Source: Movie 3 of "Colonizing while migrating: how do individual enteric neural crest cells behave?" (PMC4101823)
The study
The authors film individual enteric neural crest-derived cells (ENCCs), the migratory cells that give rise to most of the enteric nervous system, in explants of embryonic mouse gut kept in culture, and track their movement at different distances from the migratory wavefront (the most caudal ENCC).

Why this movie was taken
It follows cells from several starting positions in one untreated colon explant from an E12.5 Ednrb-hKikGR mouse. All ENCCs express KikGR, a protein that changes from green to red emission when exposed to violet light (405 nm laser). Four groups of ENCCs were photoconverted; at the start of imaging they lay 80, 200, 600 and 1,000 µm from the most caudal cell. Single panel, red channel only, so ENCCs that were not photoconverted (green) are not displayed. Caudal is to the right. Confocal z-series, X10 objective, shown as projections; one image every 10 min for 5 h (30 frames). No scale bar or printed clock is described.

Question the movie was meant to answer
How do the positions of ENCCs from different starting locations, relative to each other and along the colon, compare over time?

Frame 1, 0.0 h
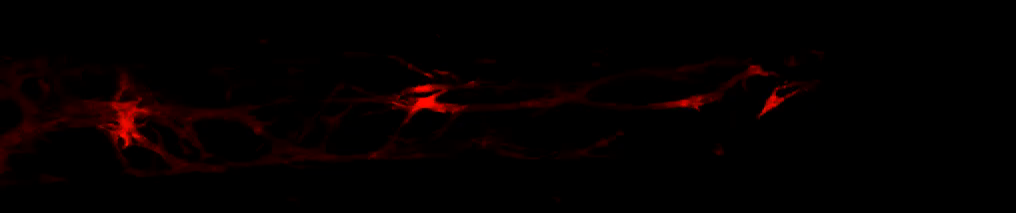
Enteric neural crest cells (ENCCs) are colonizing this embryonic colon from rostral to caudal, building the precursor of the enteric nervous system as they advance. From other work, they migrate mostly in contact with one another, in chains and strands through the gut mesenchyme. GDNF–RET and endothelin-3–EDNRB signalling, with proliferation, sustains the advance.

Every ENCC here carries KikGR, but only photoconverted protein is displayed, so the four bright groups are tagged subsets of a largely hidden population. Conversion marks a cell's starting place, allowing the experiment to ask whether cells near the front keep leading, and whether those behind follow, mix or stay to populate their own stretch of colon.

At this moment the tagged cells are still in compact groups. The most rostral group, about 1,000 µm behind the front, sits where several strands meet and sends processes in many directions. The 600 µm group also branches, while the 200 µm group is drawn out along a thin strand. The 80 µm group is an elongated, spindle-like cell or small cluster beside sparse processes. Faint signal, probably from weakly converted or unconverted neighbours, traces a looping network that thins toward the front. A single frame cannot show direction or speed.

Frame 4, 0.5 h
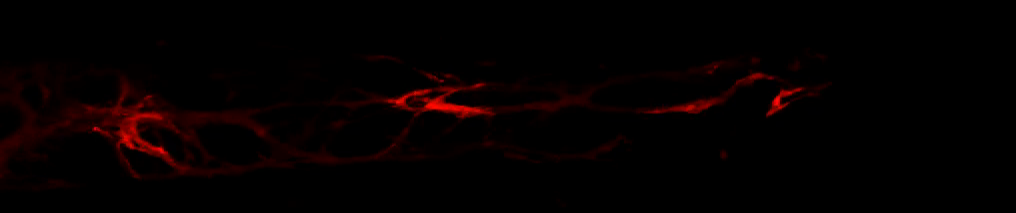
The tagged ENCCs are starting to disperse along the network, and the two rear groups spread in several directions while the front group reaches caudally without yet clearly travelling. In the 600 µm group, the compact mass opens into curved arms. Its brightest part lengthens caudally along an existing strand, while other processes still reach rostrally and across the gut. The 1,000 µm group loosens in the same way, sending one process rostrally and more labelled material obliquely into a caudal strand. The 200 µm group mostly stretches along its strand.

The 80 µm group narrows and its forked front process reaches caudally. Its rear tip shifts by roughly 10 µm, but neighbouring strands shift caudally by about half that, so the gut itself is moving slightly and the cell or cluster has advanced only about 5 µm through it. Probably actin-driven protrusion and adhesion to neighbouring cells or matrix are pulling the front forward before actomyosin contraction brings up the rear. Across all groups, process extension and cell body movement cannot yet be separated. The groups keep their order along the colon, and the hidden strands keep their arrangement as likely routes.

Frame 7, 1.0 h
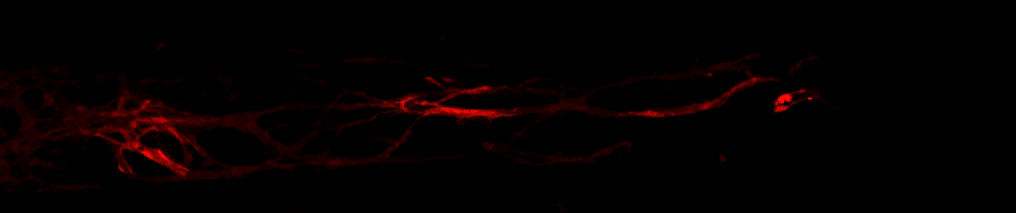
The tagged ENCCs keep dispersing by stretching apart along shared strands, so the groups spread mainly as individual cells and processes rather than as blocks. In the 1,000 µm group, the thick mass at the strand junction separates into narrower elements. One elongated cell or small cluster extends its caudal tip by roughly 10–15 µm while its link to the junction thins, but its thickest part hardly shifts, so it is probably elongating before full translocation.

The 600 µm group lengthens caudally by about 30 µm and also sends finer processes rostrally. The 200 µm group spreads along its strand, including rostrally, showing that orientation is not uniformly caudal even near the front.

The foremost cell or cluster compacts and rounds, its rear tip creeping forward while a thin process stays caudal. Probably contraction is drawing in the body between protrusive steps; rounding before division is possible, but no division is resolved. The groups' order is unchanged.

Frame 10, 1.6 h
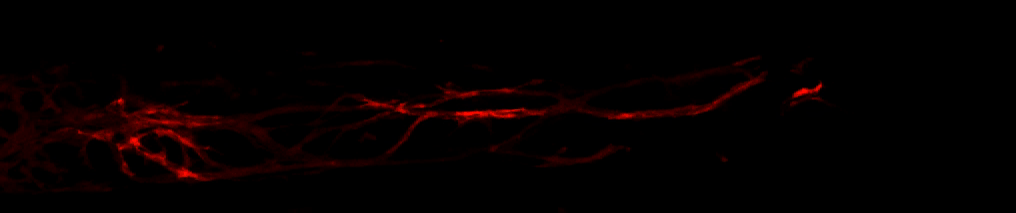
The foremost ENCCs shift from compaction into translocation. Labelled material flows from the rear swelling into the processes ahead, then the rear is withdrawn, carrying the brightest body roughly 30 µm caudally before its leading end turns sideways. This makes pre-division rounding unlikely. Two parallel, unequally bright elements probably represent neighbouring cells, though a forked cell is possible. Meanwhile the 200 µm strand's caudal tip retracts by about 20 µm and redirects, while its labelled rear extends rostrally. The gap to the front widens, so these cells are not simply following the leaders.

In the 1,000 µm group, the bright mass moves along the oblique process into the caudal strand, supporting actual body movement there. Another cell rounds at the junction for about 20 minutes (1.2–1.4 h), then becomes irregular again; mitosis is possible, but no daughter pair is resolved.

The 600 µm group spreads about 45 µm caudally and also rostrally. Groups remain in order: caudal advance emerges from mixed individual behaviours.

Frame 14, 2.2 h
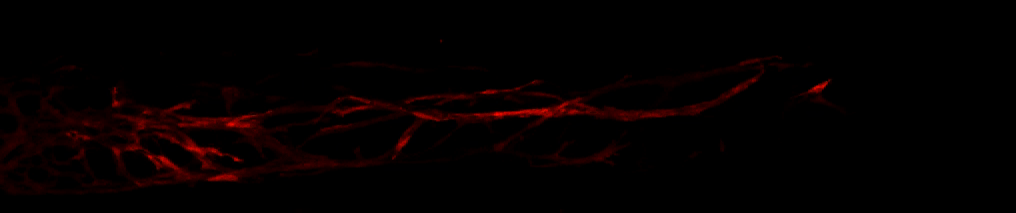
Labelled ENCCs now travel in opposite directions on the same strands, beginning to close the gaps between starting groups. The brightest 600 µm material advances about 50 µm caudally while a bright 200 µm patch shifts rostrally by perhaps 70 µm, and their labels meet at a strand junction. Exchange of places there is possible, but individual cells are not resolved. Behind them, other 600 µm label runs rostrally along two diverging strands, and another 600 µm cell turns into an oblique side branch and moves slightly rostrally as its connection to the junction thins.

In the 1,000 µm group, the body on the lower strand moves about 50 µm caudally and leaves its bright link behind, confirming translocation. A neighbour extends a knob-tipped process about 40 µm across an apparent gap; it is probably exploratory, although unconverted cells there would be invisible.

The foremost cell or cluster advances only 10–20 µm as its brighter element becomes triangular and a faint process stays ahead of it. Its signal has begun to fade, probably as it leaves focus, so one forked cell and two apposed cells remain equally possible. The 200 µm strand's caudal tip barely advances.

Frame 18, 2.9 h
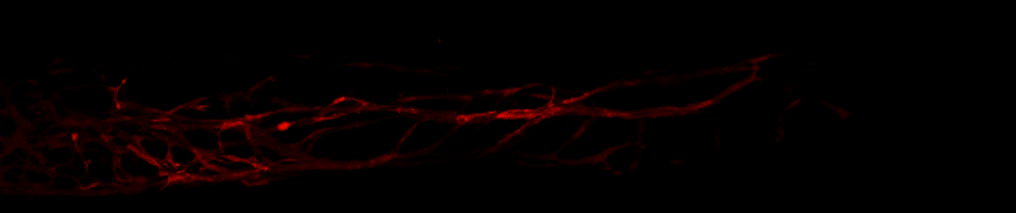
ENCCs now cross between strands as well as along them, showing the network to be a branching set of routes whose occupants change. In the 1,000 µm group, the knob-tipped process fills into a cell body that advances about 35–40 µm and reaches tissue near the lower strand. What looked exploratory therefore became a migration path, and a second body rounds, elongates and follows it, probably guided by contact with the first. A neighbour leaves the upper strand, travels roughly 60 µm caudally and ends compact; pausing or pre-division rounding are both possible.

The 600 µm side-branch cell reaches the lower strand and spreads into it. On the main strand, one bright body moves about 40 µm caudally while brighter material ahead stalls near the junction. Other 600 µm label keeps running rostrally toward the 1,000 µm cells.

At the front, the bright body reverses, moving about 35 µm rostrally and turning across the gut, while a dimmer body takes shape caudal to it. Opposite movements favour two separating cells over one forked cell. The whole front has faded, probably out of focus, so a missing link between them means little. The 200 µm strand's tip still does not advance.

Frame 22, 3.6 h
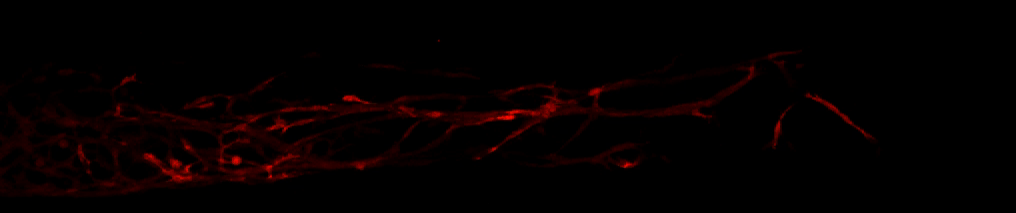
Some ENCCs leave migration temporarily and round up, while their neighbours keep moving. The compact cell near the upper strand becomes a sphere by 3.1 h, turns two-lobed about 10 minutes later, then spreads into branched processes. That sequence favours division over a simple pause, although two daughters are not cleanly separated. The cell following the former knob-tipped leader also rounds by 3.4 h and stays round, as does another at the oblique strand further rostral, perhaps entering mitosis; the leader contacts the lower strand and extends caudally without its follower. Division during migration would supply cells for advance and for populating colon already reached. Beside the upper sphere, label that has run rostrally from the 600 µm group arrives, so these two groups now touch.

At the 600/200 µm junction, one labelled body moves about 40 µm caudally as another goes roughly 40 µm rostrally along the oblique branch. At the lower strand's caudal end a cell brightens without label arriving along the strand, probably by moving into focus.

The front pair regains its earlier brightness in one step, a refocus, yet its gap persists, strengthening the two-cell reading. The rostral cell now lies across the gut; the leader stretches into a long, thin bipolar shape with little earlier body movement. Behind them, the 200 µm strand finally extends a fine process toward the pair.

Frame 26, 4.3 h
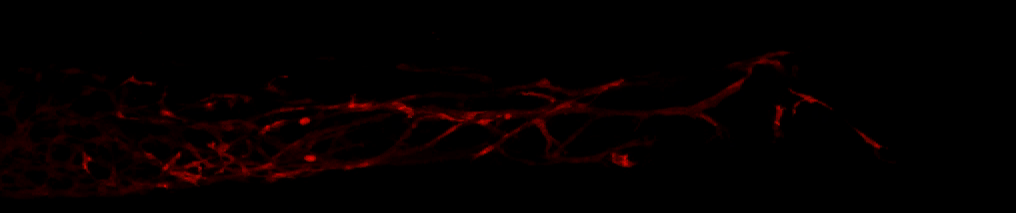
ENCCs are building a new route between strands while the front loosens into separate cells. From the 600/200 µm junction, a process appears by 3.8 h, lengthens about 50 µm across an apparent gap and thickens as it nears the lower strand. Filling by a migrating cell is likely, although unconverted partners there would be invisible. Close by, the bright stalled material separates into a small compact body that stays put and an elongated part that shifts about 20 µm rostrally. On the upper strand, a cell that had run rostrally from the 600 µm group and paused reverses: it stretches, then regathers roughly 75 µm caudally, nearly back at that group's starting level. Rostral runs are therefore not permanent changes of course.

The round follower from 3.6 h flattens and branches within 20–30 minutes. Division is possible, but no daughters are resolved. Two other elongated cells round up at 4.3 h, perhaps entering mitosis.

The thin leader breaks into two bodies with nearly equal shares of an almost unchanged total label. Two end-to-end cells that had overlapped would explain this, since no sphere came first; a division without full rounding cannot be excluded. The foremost advances about 20 µm; the other branches and reaches rostrally. Being near the front does not ensure steady caudal progress.

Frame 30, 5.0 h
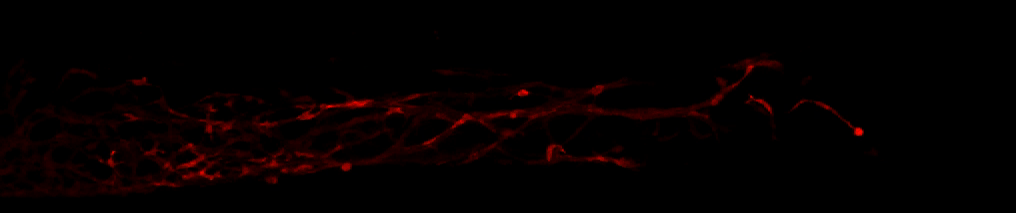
Migrating ENCCs are dividing while neighbours keep exploring. One of the two cells that had rounded by 4.3 h resolves into two small, touching bodies at 4.7 h, the movie's clearest daughter pair; these then merge into the labelled network, probably by spreading. The other round cell elongates and branches without resolved daughters, and another sphere forms on the lower strand.

At the front, the foremost cell stops advancing, shifts about 15 µm rostrally and becomes spherical. Its faint caudal process shrinks while a thin process joins it to the cell behind, restoring contact or exposing a bridge previously too faint to see. Mitotic entry is likely, but recording ends before division. The third, most rostral front cell extends a process back toward the 200 µm strand and ends about where the group began.

The cell crossing between strands withdraws from the upper one and gathers beside the lower, confirming migration. Another body moves rostrally along an oblique branch, as a 1,000 µm cell extends about 50 µm caudally.

After 5 h, the rear and front labels remain broadly ordered despite local mixing of 1,000 with 600 µm and of 600 with 200 µm label: colonization combines advance, backtracking, dispersal and division.

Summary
ENCCs colonize the colon as a branching network of contacting cells, which advances through many unequal individual movements. From other work, GDNF–RET and endothelin-3–EDNRB signalling and proliferation sustain this advance (PMC3725693).

At 0 h the tagged groups are compact. By 1.0 h they stretch along strands, with processes reaching both rostrally and caudally. By 2.2 h cell bodies translocate: a 1,000 µm body runs caudally along the lower strand, while 600 and 200 µm labels approach each other in opposite directions and meet. Other 600 µm label runs rostrally and meets the 1,000 µm cells by about 3.1 h. Between 2.9 and 4.3 h cells cross between strands, at least once after an exploratory process had reached over. One cell rounds up at 1.2 h and several more from about 3 h; one resolves into a likely daughter pair at 4.7 h.

At the front, labelled cells advance irregularly and separate into three bodies. By 5.0 h the foremost is spherical, after a slight retreat, and lies roughly 120 µm caudal to the group's start, while the rearmost has reversed and made no net progress. The 1,000 µm group is now scattered through a dense mesh.

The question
The movie answers partly. Starting order broadly persists: the 80 µm label is still foremost and the 1,000 µm label is mostly rearmost (0.0, 2.2 and 5.0 h). No rear group visibly overtakes the front. Within that order, groups disperse and lose their boundaries: 600 and 200 µm labels meet from 2.2 h, and 600 and 1,000 µm labels by about 3.1 h. Net progress is mainly caudal but includes rostral runs, one of which a 600 µm cell reverses at 3.6–4.3 h. The 200 µm strand's caudal end gains little. Cells from one start diverge widely, even at the front.

Exact displacements and exchanges of rank remain uncertain, because all groups share one label, strands overlap in projection, unconverted cells are hidden and this is one explant. The front was also nearly out of focus from about 2.4 to 3.1 h.

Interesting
1. Cells round up amid active migration, including the foremost cell at 5.0 h; those seen to the end re-elongate within about 20–40 minutes. Division may supply cells both for advance and for populating colon already reached. I am fairly confident about the 4.7 h pair but unsure of the others, as rounding may also mean pausing or light damage. A nuclear reporter, phospho-histone H3 staining and unconverted controls would test this.

2. Cells that start together at the front part ways: one reverses from 2.6 h while others go on, and the 200 µm strand behind stalls. By 5.0 h a thin process joins the foremost cell to the one behind. Front cells may advance with little contact and then regain it. The reversal and stall are fairly clear, but the isolation is uncertain because a faint bridge is just visible at 4.0 h and unconverted neighbours are hidden. Imaging both KikGR forms, or a membrane reporter, would show contacts; ablating the follower would test dependence.

3. Processes that cross between strands become cell paths (2.9 and 4.3 h), perhaps creating network branches. I am moderately confident of the crossing, less so that the routes are new: elsewhere, neurites run along ENCC chains up to the wavefront, and strand layout persists while cells move through it (PMC3725693). Two-channel imaging, with axons and matrix labelled, would reveal existing guides.

